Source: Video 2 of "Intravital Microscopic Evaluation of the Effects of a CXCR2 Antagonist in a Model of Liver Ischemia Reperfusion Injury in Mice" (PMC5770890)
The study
The authors clamp the blood supply to the left and median liver lobes of mice for 60 min, release the clamp, and study liver injury and neutrophil behaviour at different reperfusion times, with or without reparixin, a CXCR1/2 antagonist.

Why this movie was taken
It belongs to a series comparing sham-operated mice with mice at 6, 12 and 24 h of reperfusion; this one should be 6 h, with no reparixin mentioned. The liver of a live, anaesthetised male LysM-eGFP mouse is filmed by confocal microscopy (10x objective). Green: eGFP, mainly neutrophils, with settings chosen to exclude dim mononuclear cells. Red/orange: Sytox Orange, injected intravenously, labelling extracellular DNA and dead cells. Single panel, 31 frames, 1 frame per min, about 30 min. No scale bar is visible in the frames supplied.

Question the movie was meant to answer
How are neutrophils and DNA label distributed in the liver at this reperfusion time, and how do the neutrophils behave over 30 min?

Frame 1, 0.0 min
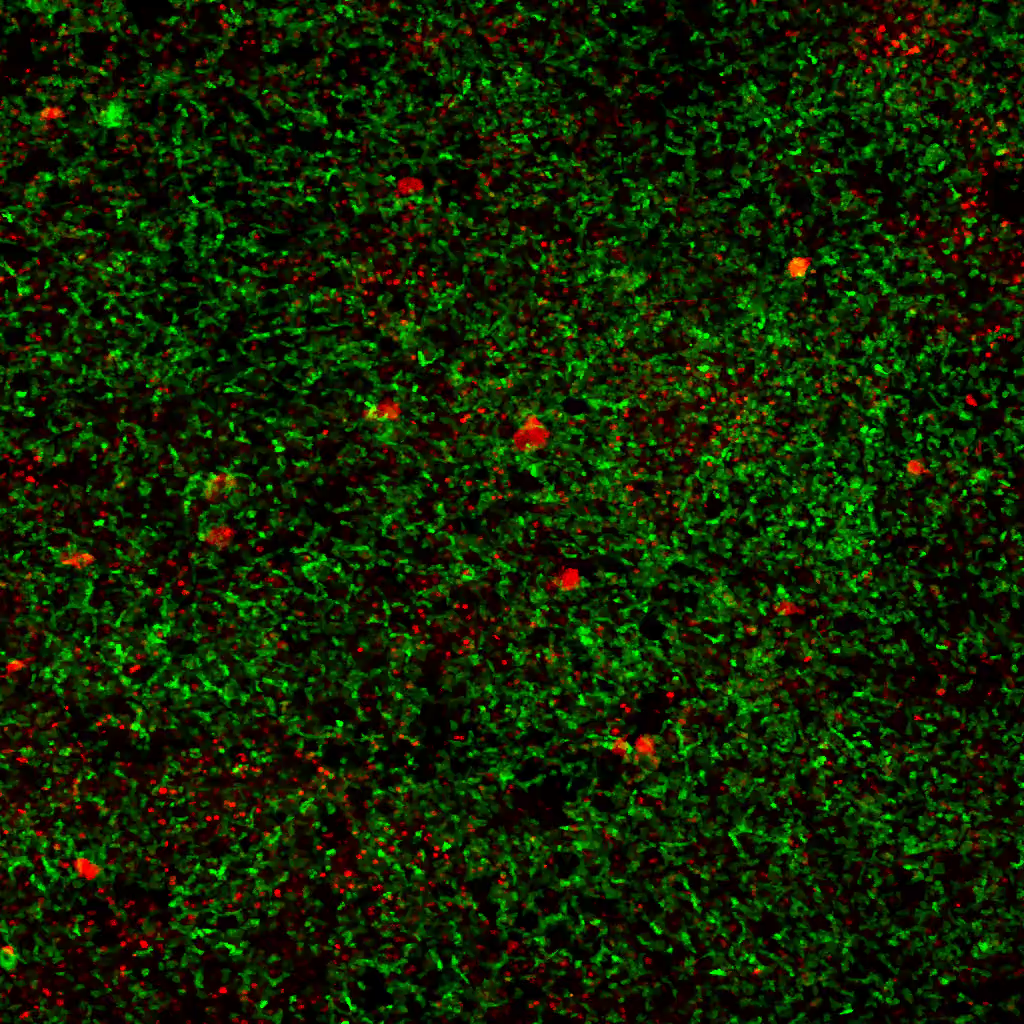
The liver is a sponge of hepatocyte plates threaded by sinusoids, capillaries hardly wider than a leukocyte, where portal and arterial blood mixes and drains to central veins. In an uninjured liver, few neutrophils linger there. After ischemia, returning blood adds oxidative damage. Dying hepatocytes release DNA, mitochondrial products and other danger signals, and Kupffer cells and endothelium help produce chemokines that recruit neutrophils through CXCR2. The movie asks where these neutrophils settle relative to dead cells, and whether they crawl or stay put.

At what is presumably 6 h of reperfusion, the liver is already heavily infiltrated: eGFP-bright cells, mainly neutrophils, crowd nearly the whole field, many irregular or elongated and some lined up in short strings, as expected if they occupy sinusoids. Sytox Orange marks many small spots, probably nuclei of cells with ruptured membranes, concentrated in patches that suggest uneven injury. Neutrophils lie in and around these patches rather than only inside them. About a dozen much larger Sytox bodies, some overlapping eGFP, could be clumps of dead cells or released DNA; overlap alone does not prove neutrophil extracellular traps. Small dark gaps may be parenchyma or vessels without labelled cells. Motility cannot be judged yet.

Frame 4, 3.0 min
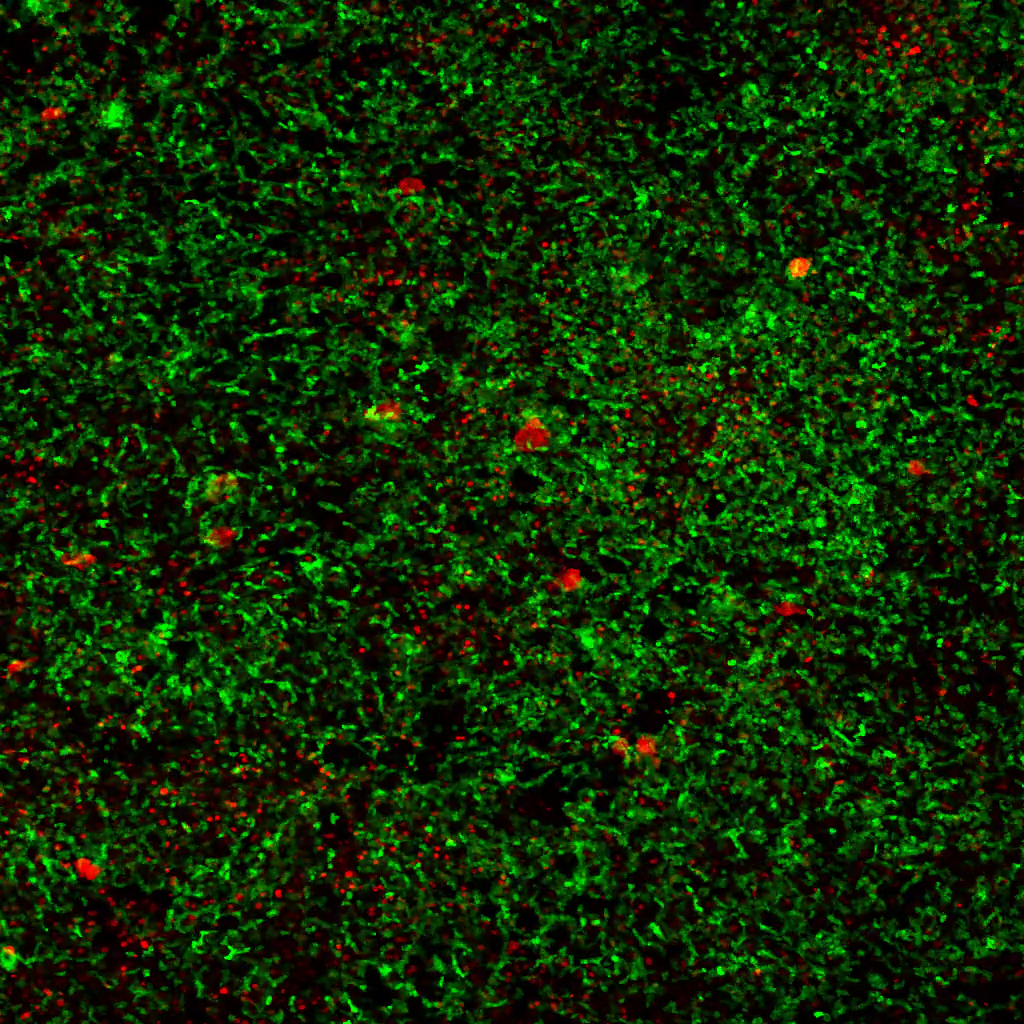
The neutrophils are rearranging within the injured liver, but slowly and unequally. The large Sytox bodies and the main patches of small Sytox spots hold their positions, so sideways tissue drift does not explain the change. Around them, most of the fine pattern of eGFP-bright cells survives from one minute to the next, yet by 3 min a good part of it has changed. Many cells shift by only a fraction of their width per minute while others move on or change shape. Slow crawling mixed with cells that stay put fits this best. In other sterile liver injury models, neutrophils crawl along sinusoids using Mac-1 on endothelial ICAM-1. At this density I cannot follow most single cells reliably, so direction remains open. The area occupied by eGFP also grows by about a fifth, through new arrivals or a small change of focus.

Some cells clearly stay put: a compact eGFP-bright cluster and the eGFP signal on several large Sytox bodies persist, perhaps neutrophils held at debris or dying there. Sytox labelling shows no clear spread, so most of the visible death probably preceded filming.

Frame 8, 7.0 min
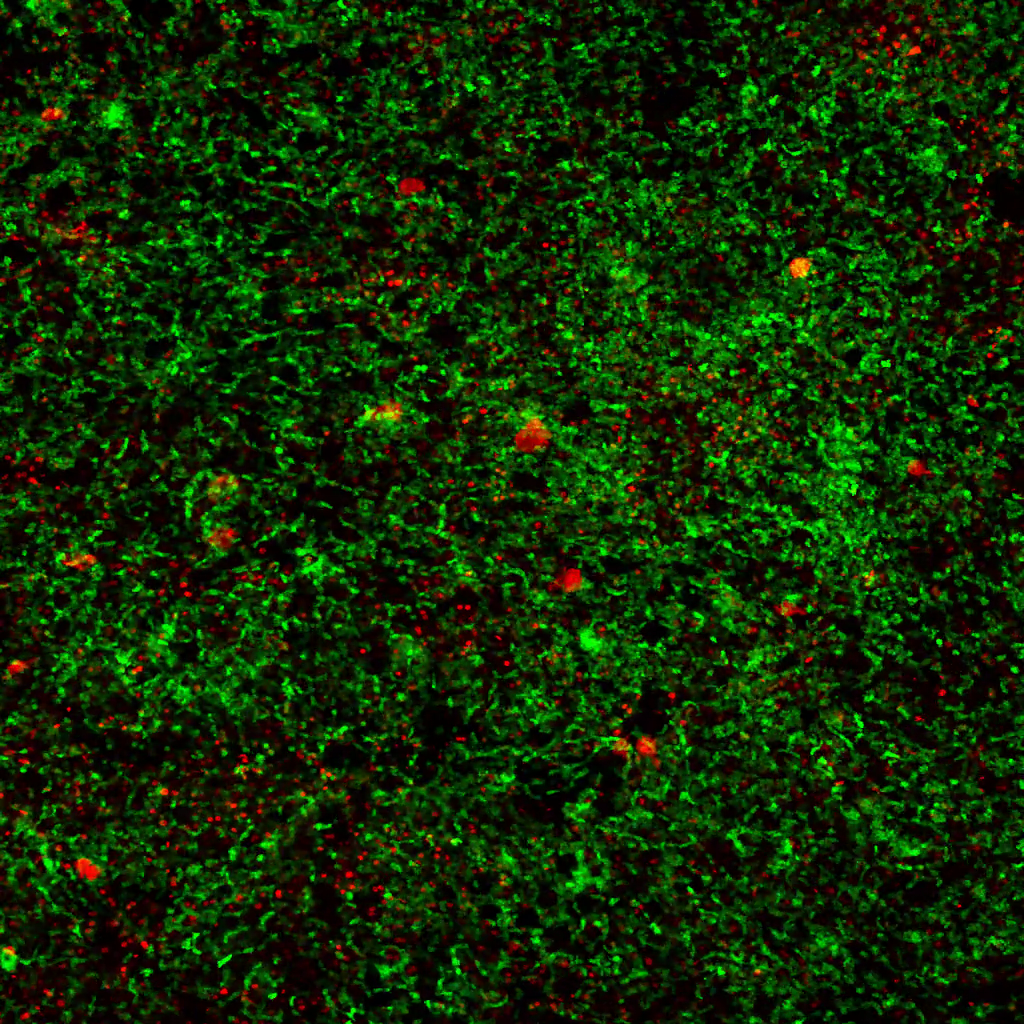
Neutrophils are starting to gather locally while the rest of the infiltrate keeps shuffling. The site lies between the central patch of small Sytox spots and a compact Sytox body at its outer side. It is no richer in eGFP than the field average at 3 min, begins to brighten at 4 to 5 min and holds about three times as much eGFP by 7 min. The field as a whole barely changes and the nearby Sytox bodies stay sharp and in place, so neither general brightening nor sideways drift is the cause, although a local change in depth could contribute. At least two smaller foci elsewhere also become more compact, so gathering is not confined to this site.

In other sterile injuries, neutrophils arriving near dead cells release LTB4 and CXCR2 ligands that draw in more neutrophils. Such relay could operate here, but slowed cells or a partly blocked sinusoid would also crowd neutrophils together, and I cannot trace cells converging. The crowding forms beside the Sytox patch rather than over it, and that patch does not grow, so there is no sign yet that the gathering cells are causing new death.

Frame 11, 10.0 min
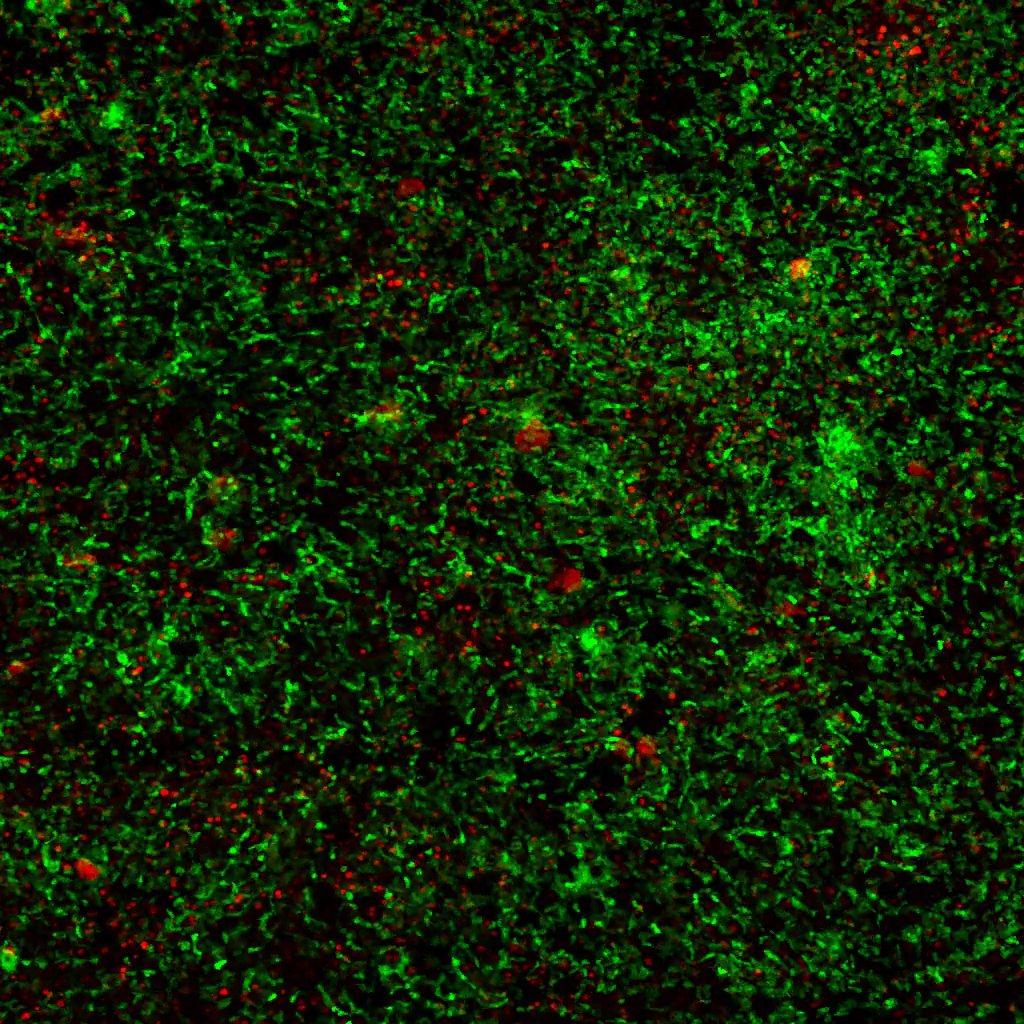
Neutrophil gathering now looks like real local clustering. Beside the central Sytox patch, the loose crowd seen at 7 min tightens step by step into a compact knot in which individual eGFP-bright cells can barely be told apart, with a looser tail of cells trailing from it. An older compact eGFP cluster nearby stays about the same and eGFP across the rest of the field falls slightly, so general brightening does not explain the change. The tissue a few cell widths outside the knot thins as the knot grows, and eGFP in the whole neighbourhood rises a little, as expected if cells come in from nearby. Nearly all the large Sytox bodies dim by about a quarter while small Sytox spots hardly change. That fits a small focus shift better than dye bleaching, and some contribution of focus to the knot remains possible.

The steady build-up at one site over several minutes fits neutrophil swarming, in which arriving cells reinforce the attractant signal and then stick to one another. LTB4 and CXCR2 ligands could drive this here, but neither is visible, and trapping in a poorly perfused sinusoid is still an alternative. No new Sytox signal appears within the knot, so whatever started it, large-scale membrane rupture there is not evident. Elsewhere the infiltrate keeps reshuffling.

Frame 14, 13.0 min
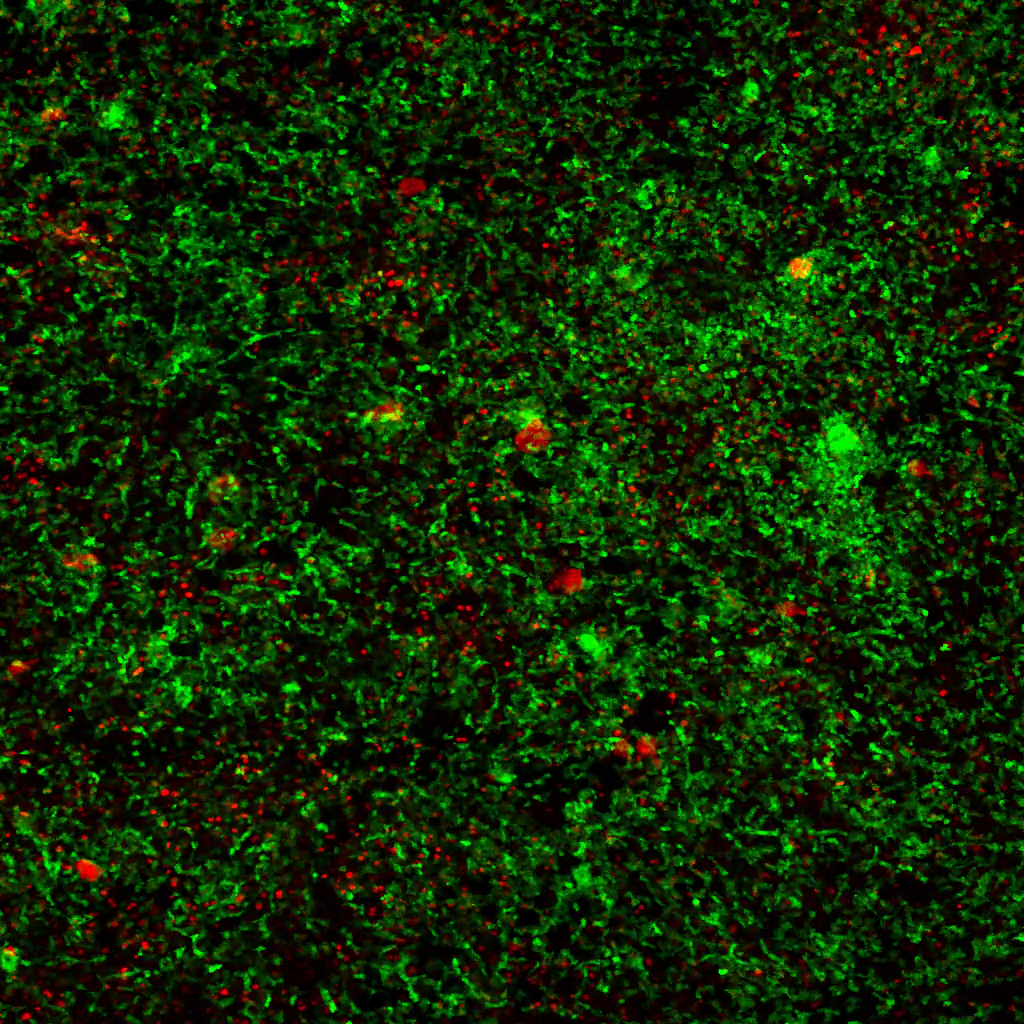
The neutrophil cluster is consolidating: a dense core forms inside the loose gathering. Between 10 and 13 min the eGFP-bright knot tightens until its cells merge into one nearly solid mass, most clearly from 12 min, while a halo and tail of separable cells remain. This core-and-halo arrangement resembles swarms in other injured tissues, where LTB4 and CXCL2 promote aggregation in the growing cluster (PMC9038224). Total eGFP in the core and its surroundings rises only a few per cent over these minutes, so packing together of cells already nearby probably accounts for most of this step, with some recruitment. The core is too bright to count cells.

The core retains bright eGFP and shows no obvious Sytox, so most of its cells probably still have intact membranes; rupture would leak eGFP and admit the dye. The Sytox body on the outer side gains eGFP at its edge, but its Sytox brightens at the same time and so do the other large Sytox bodies. A focus shift therefore explains this better than neutrophils touching it, and the recovery makes bleaching an unlikely cause of the earlier dimming. Elsewhere, reshuffling continues.

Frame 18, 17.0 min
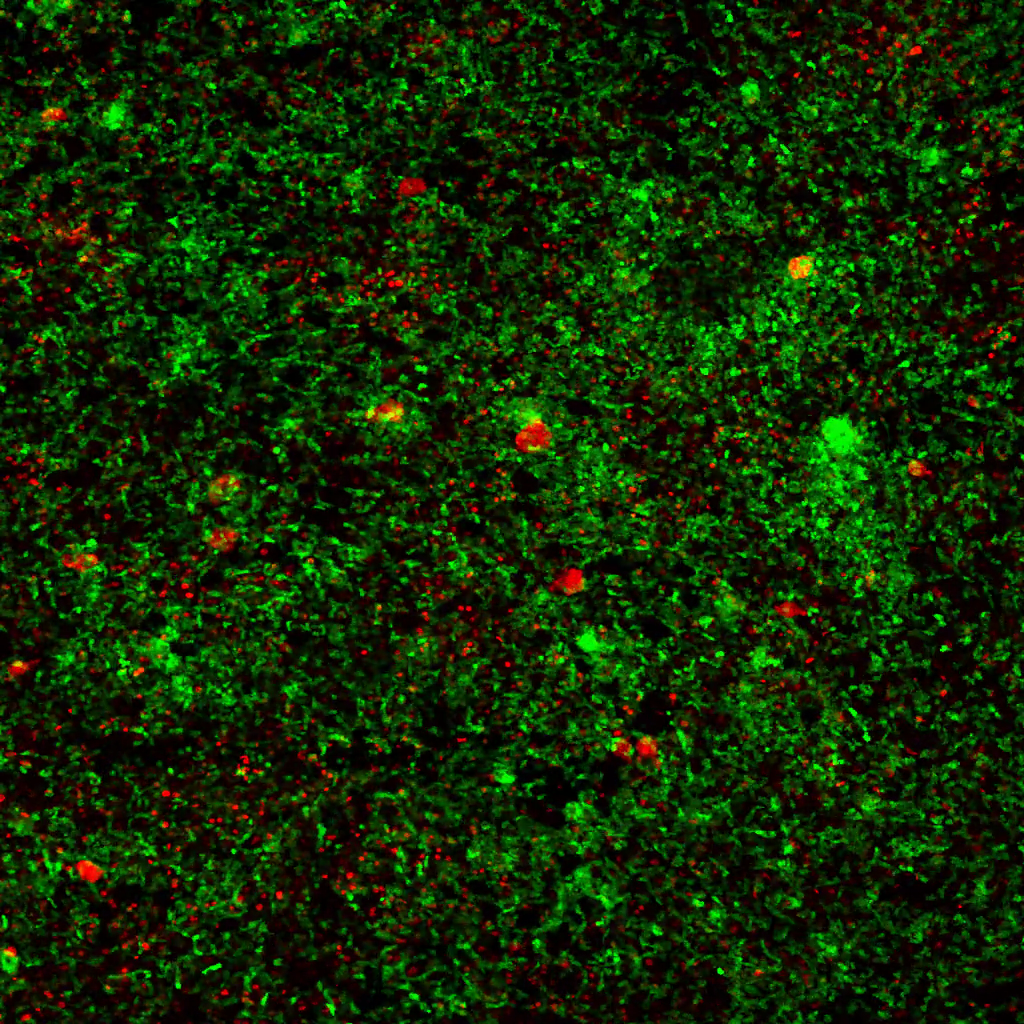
The neutrophil cluster has passed from rapid tightening to a plateau. Its dense core persists from 13 to 17 min at the same site, becoming a little rounder and broader as the fringe on the side away from the tail merges into it. The tail stays crowded but loose and spreads slightly rather than draining into the core, so recruitment and departure may be roughly balanced, or most cells may simply be stuck. In injured mouse skin and infected lymph nodes, neutrophils stop at swarms when GRK2 desensitises their receptors for the swarm attractants (PMC9038224); that could apply here, but this interval is too short to tell.

The core still shows no clear Sytox, which weakens the idea that mass neutrophil lysis or DNA release accompanies clustering. The outer Sytox body shows more eGFP across its surface, but its Sytox signal and that of most other large Sytox bodies brighten too, so a change of focus is likelier than neutrophils newly covering debris. Elsewhere, the infiltrate keeps reshuffling and no second cluster of this size forms.

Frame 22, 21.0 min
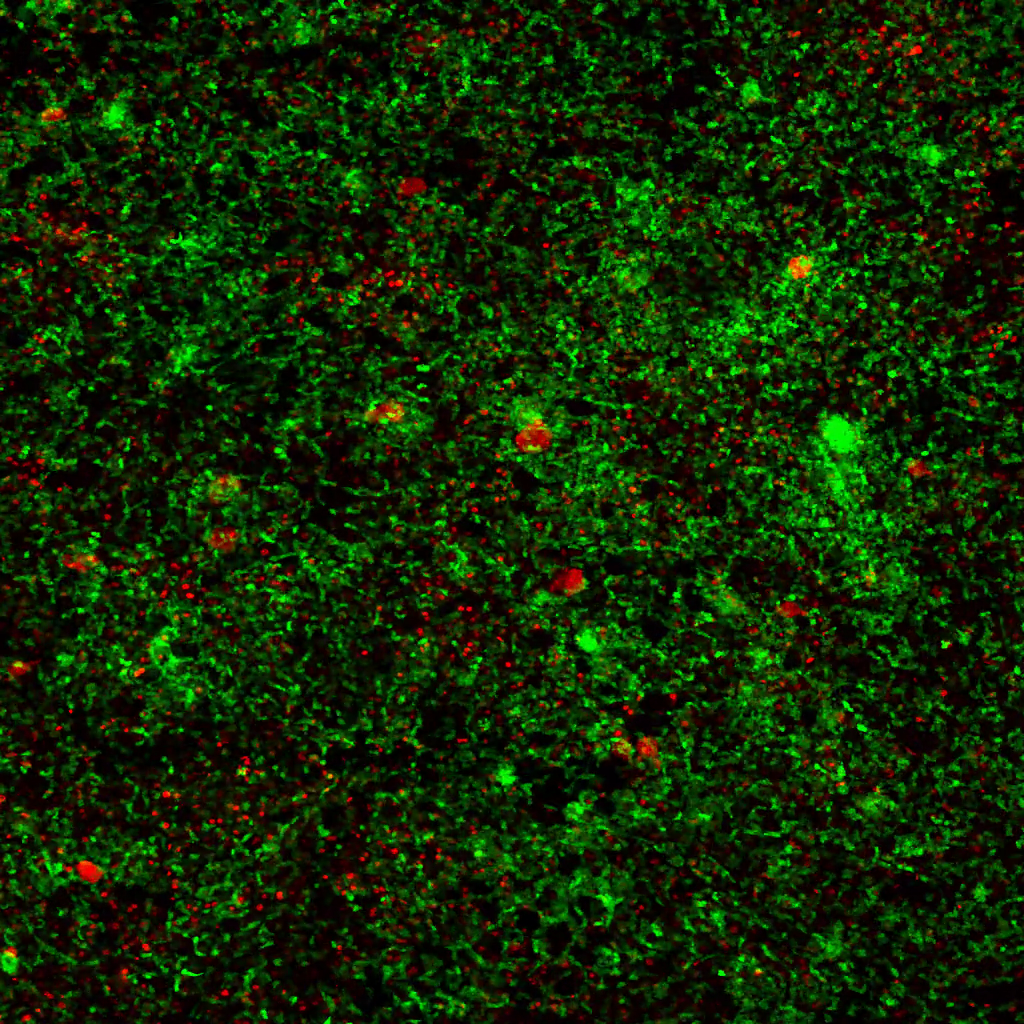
The neutrophil cluster is now reorganising mostly in its tail. The dense core keeps its place and nearly its size, while from 18 to 19 min the loose crowd beside it thins and the tail condenses into a narrow, eGFP-bright strand reaching to the core. The strand narrows to about half the tail's earlier width without a clear change in total eGFP there, so cells already present probably rearranged rather than many new ones arriving. They may be lining up along one or a few sinusoids toward the core, or sticking together where they are. I cannot trace cells entering it, so direction is unproven, and the strand also fits packing in a poorly perfused vessel. The core still shows no clear Sytox.

Neutrophils also become denser in a second, looser band near the Sytox body on the other side of the core from the tail, clearest at 20 to 21 min. It resembles the first cluster's early stage, but could still disperse.

The outer Sytox body begins to lose eGFP at 20 to 21 min while its Sytox dims as well, again as expected from a focus shift rather than neutrophils leaving.

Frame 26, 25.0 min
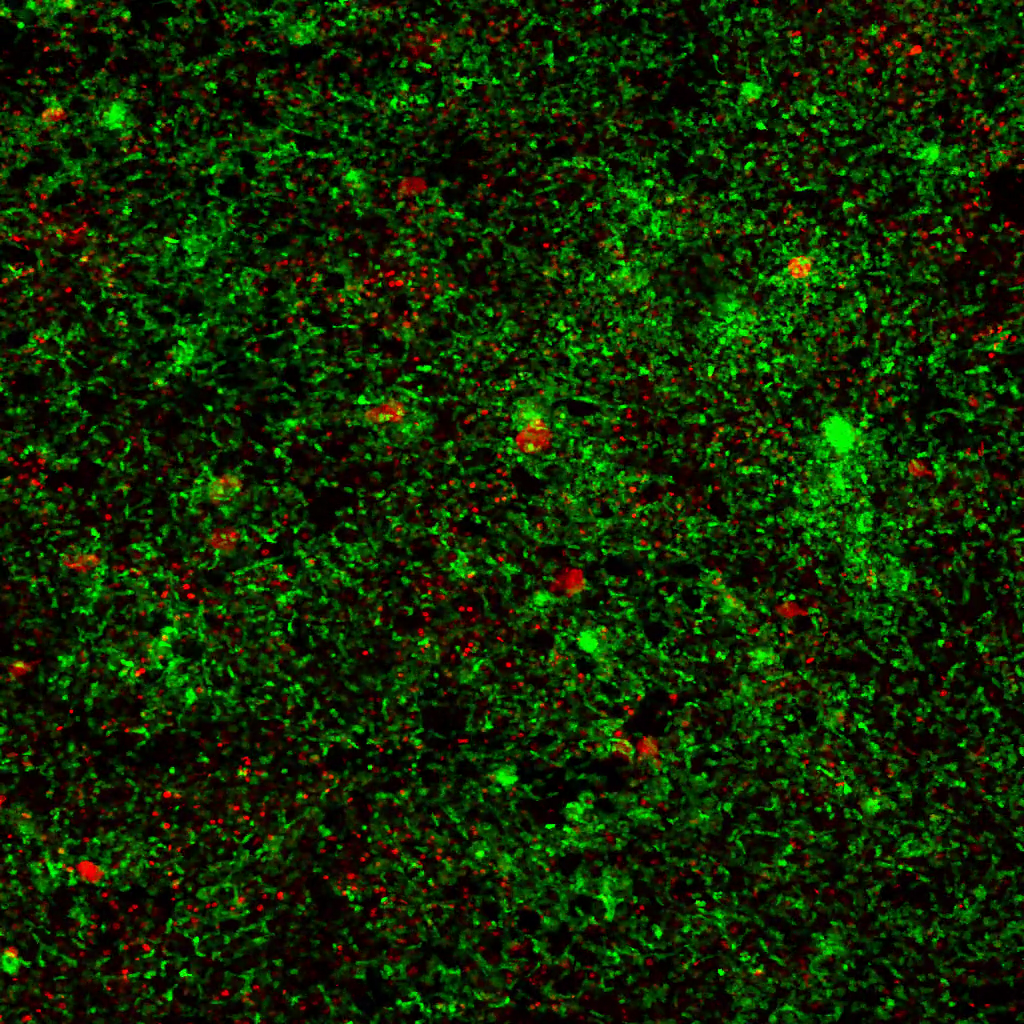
The neutrophil cluster now combines a stable core with a tail that keeps changing. From 21 to 25 min the core holds its place and brightness, while the condensed strand loosens from about 23 min into a broader, grainier stream that reaches farther from the core. The strand I described at 21 min was therefore temporary, which argues against a fixed plug of packed cells in one blocked sinusoid. More likely, core cells are held by adhesion to one another while tail neutrophils still shift among neighbouring sinusoids, though I cannot tell whether they are arriving or leaving.

The second band neither disperses nor becomes a solid core. Its neutrophils thin beside the Sytox body but become denser in a smaller, hazy patch some distance away, where eGFP rises by about a tenth; part of the haze may lie below focus. If this is early swarming, that Sytox body is probably not its centre. The first core still shows no clear Sytox, and the patches of small Sytox spots do not spread, so this reorganisation proceeds without evident new widespread death.

